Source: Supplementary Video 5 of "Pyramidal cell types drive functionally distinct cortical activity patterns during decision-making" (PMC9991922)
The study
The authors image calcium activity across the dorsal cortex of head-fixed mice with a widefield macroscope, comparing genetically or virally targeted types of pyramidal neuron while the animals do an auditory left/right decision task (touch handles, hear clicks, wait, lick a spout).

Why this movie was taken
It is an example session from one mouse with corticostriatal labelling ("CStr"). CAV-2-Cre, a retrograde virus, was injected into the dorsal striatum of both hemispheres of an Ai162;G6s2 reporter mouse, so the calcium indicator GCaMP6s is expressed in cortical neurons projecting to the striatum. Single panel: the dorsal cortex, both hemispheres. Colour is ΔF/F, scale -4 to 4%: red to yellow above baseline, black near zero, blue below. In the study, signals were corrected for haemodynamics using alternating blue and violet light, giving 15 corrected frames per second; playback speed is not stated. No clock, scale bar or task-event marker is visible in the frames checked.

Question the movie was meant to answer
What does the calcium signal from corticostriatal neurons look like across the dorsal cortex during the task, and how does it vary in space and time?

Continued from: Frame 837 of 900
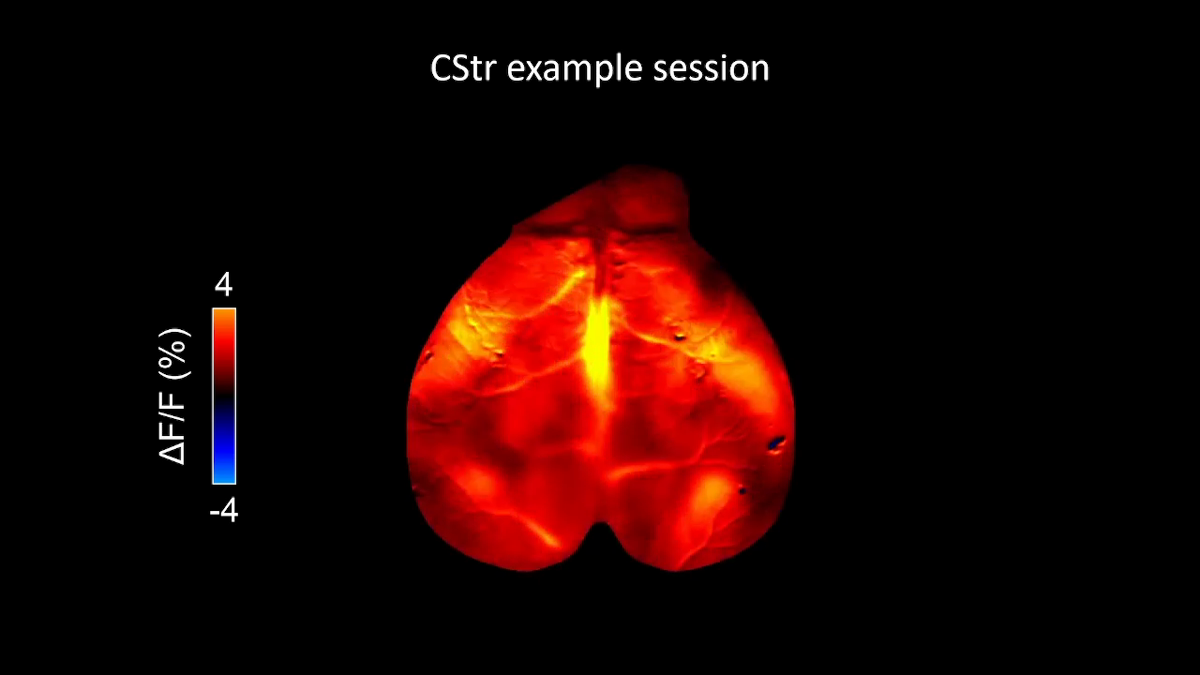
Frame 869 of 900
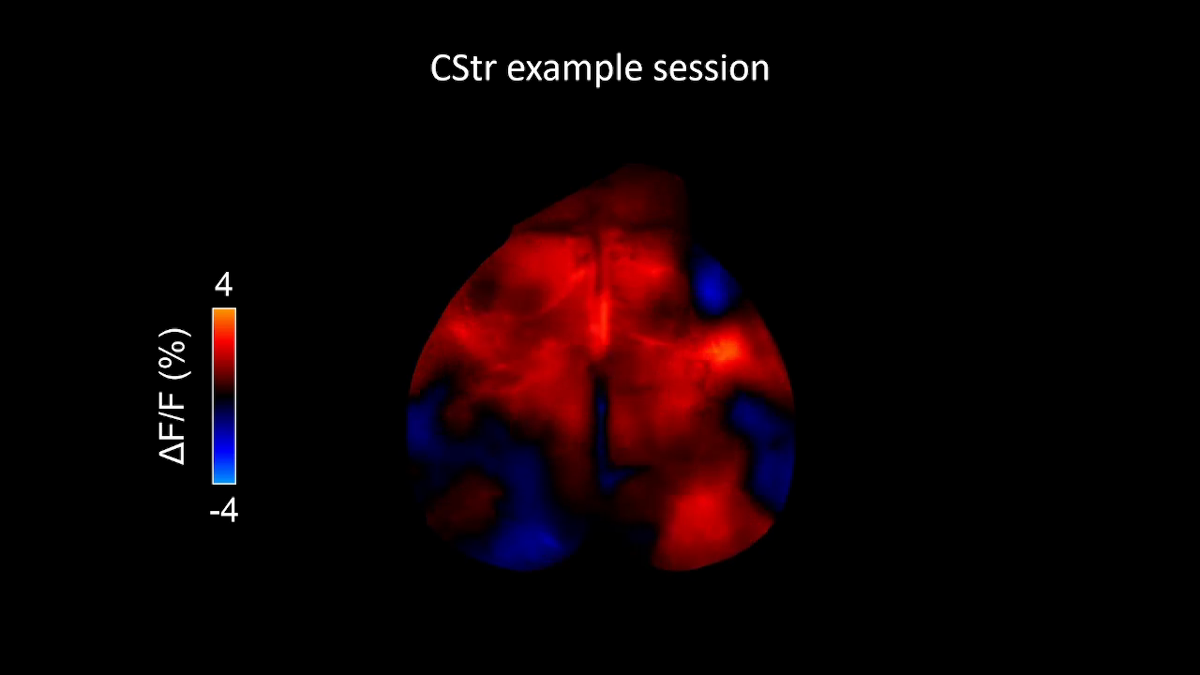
Corticostriatal output builds past the initial surge into a near-cortex-wide plateau, then retreats from posterior-left and far-lateral cortex. Paired lateral somatosensory populations peak around frame 842, and paired parasagittal parietal or limb-related sites join them. Right visual cortex keeps growing until about 853 while its left partner stays smaller. This later visual peak would fit a bilateral movement followed by sustained visual or state-dependent input, though neither is marked.

The right anterolateral frontal edge falls below baseline by 858, before the main decline, so the shared drive never reaches all areas equally. The decline steepens after 858: by 869 left posterior and far-lateral cortex on both sides are negative, while right visual, right lateral somatosensory and weaker frontal-medial populations remain.

The posterior sinus turns negative by 842 as cortex climbs, and is less negative after 858 as cortex falls. The earlier surge was therefore probably more neuronal than its bright vessels suggested, although blood signals persist.

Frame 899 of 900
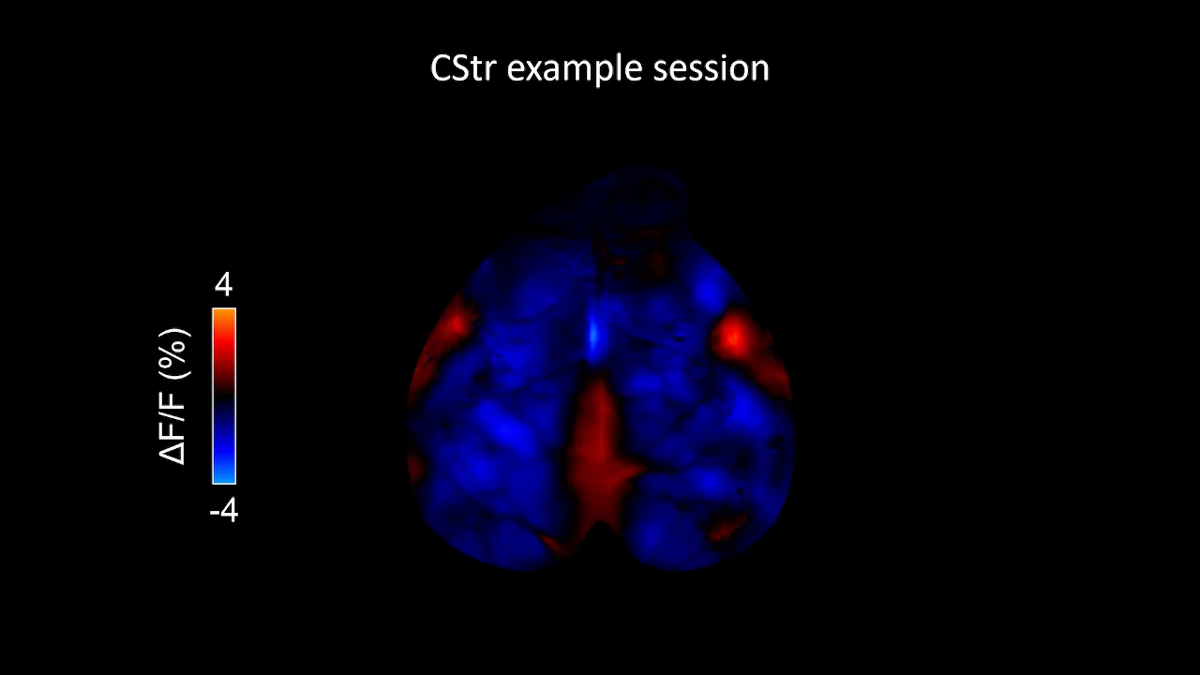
Corticostriatal output loses its shared plateau and contracts to paired far-lateral sites and a medial posterior band. Left posterior cortex goes first, entirely below baseline by frame 874, and left frontal and limb-related cortex follow by 879. By 884 most of both hemispheres are low, with only a small right visual remnant. The right lateral somatosensory focus, probably face or mouth, persists throughout with a weaker left partner, so these populations probably keep local drive, perhaps from orofacial movement, as arousal- or movement-related input wanes.

At 879 the medial signal forms two strips flanking a negative sinus, which supports retrosplenial activity. From 884 it fuses across the sinus, picks up a side vessel and peaks near 894, so delayed blood signal probably dominates later. The movie ends in a low resembling earlier ones: broad activation repeatedly gives way to selective, often paired regional output, consistent with recurring trials, though no task marker confirms this.

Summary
Corticostriatal pyramidal neurons carry cortical output to the striatum. GCaMP6s reports their pooled spiking and input, smoothed by slow calcium decay. Output alternates between near-cortex-wide activation and regional, often paired patterns; the cortex-wide average accounts for roughly half of the displayed signal's variance. Posterior and somatosensory cortex lead at frame 1, then activity contracts to a medial band by 53 and a low by 77. Frames 77–141 and about 491–559 change in straight lines and are probably filled gaps, perhaps between trials, so they show no real dynamics. After the first, probable auditory and frontal populations are active, more strongly on the left, and visual cortex dominates by 227. Medial frontal and posterior cortex engage by 269, followed by a right-weighted activation near 300 and a low by 361. Broad surges return around 405 and 435; paired orofacial cortex, probably mouth or face, outlasts the second. After the second gap a left-sided lateral-parietal-frontal state peaks at 573, ebbs, rebuilds by 595 and spreads widely by 603–620. Orofacial output leads again near 674, a separate somatosensory response follows at 721, another surge spans 837–858, and by 899 mainly paired lateral foci remain. A shared drive, perhaps arousal or movement, probably adds to local sensory and motor inputs.

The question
The movie partly answers it. It clearly shows that corticostriatal signals are spatially structured and change quickly: broad posterior-somatosensory activity (frame 1), visual dominance (227), an orofacial pair within a shared rise (435), left-weighted lateral and parietal activity with right orofacial and visual cortex below baseline (603), and small lateral foci in a widespread low (899). Homologous areas often pair, but with unequal strength. The pattern of frames 27–75 closely recurs at 441–489, each time just before a filled gap, which suggests a repeated late-trial phase. The movie cannot link these states to handle touch, clicks, waiting or licking, because no events are marked. One session from one mouse, residual vascular signal, saturated peaks and the two gaps also limit it. The study's pan-neuronal example also shows broad surges and lows, so these alone do not mark this cell type.

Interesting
First, orofacial corticostriatal neurons stay active after shared activation wanes (33–77, 446–481, 655–693, 879–899). They could sustain licking or other mouth movements. I am confident of the persistence, less of its cause; aligning activity to lick sensors and face video, then silencing these neurons, would test it.

Second, probable auditory and anterolateral frontal populations are active together after both gaps, left-weighted (141–195, 561–595), and again more bilaterally at 792–803. This could reflect click evidence reaching action planning. Confidence is moderate for recurrence, low for function and for which area leads, because the onsets fall inside or near the gaps; mapping areas with tones and comparing click side, choice and passive listening would separate explanations.

Third, visual cortex swings strongly and partly independently, outlasting sensorimotor activity at 227 and sinking through a medial rebound at 461–481. It could reflect visual input or behavioural state. Confidence in the dissociation is fairly high, in its cause low; recordings in darkness with pupil and movement tracking, plus GFP controls for blood signals, would test this. Such controls matter because GFP alone can show blood-related changes as large as some sensor signals [PMC12119086].

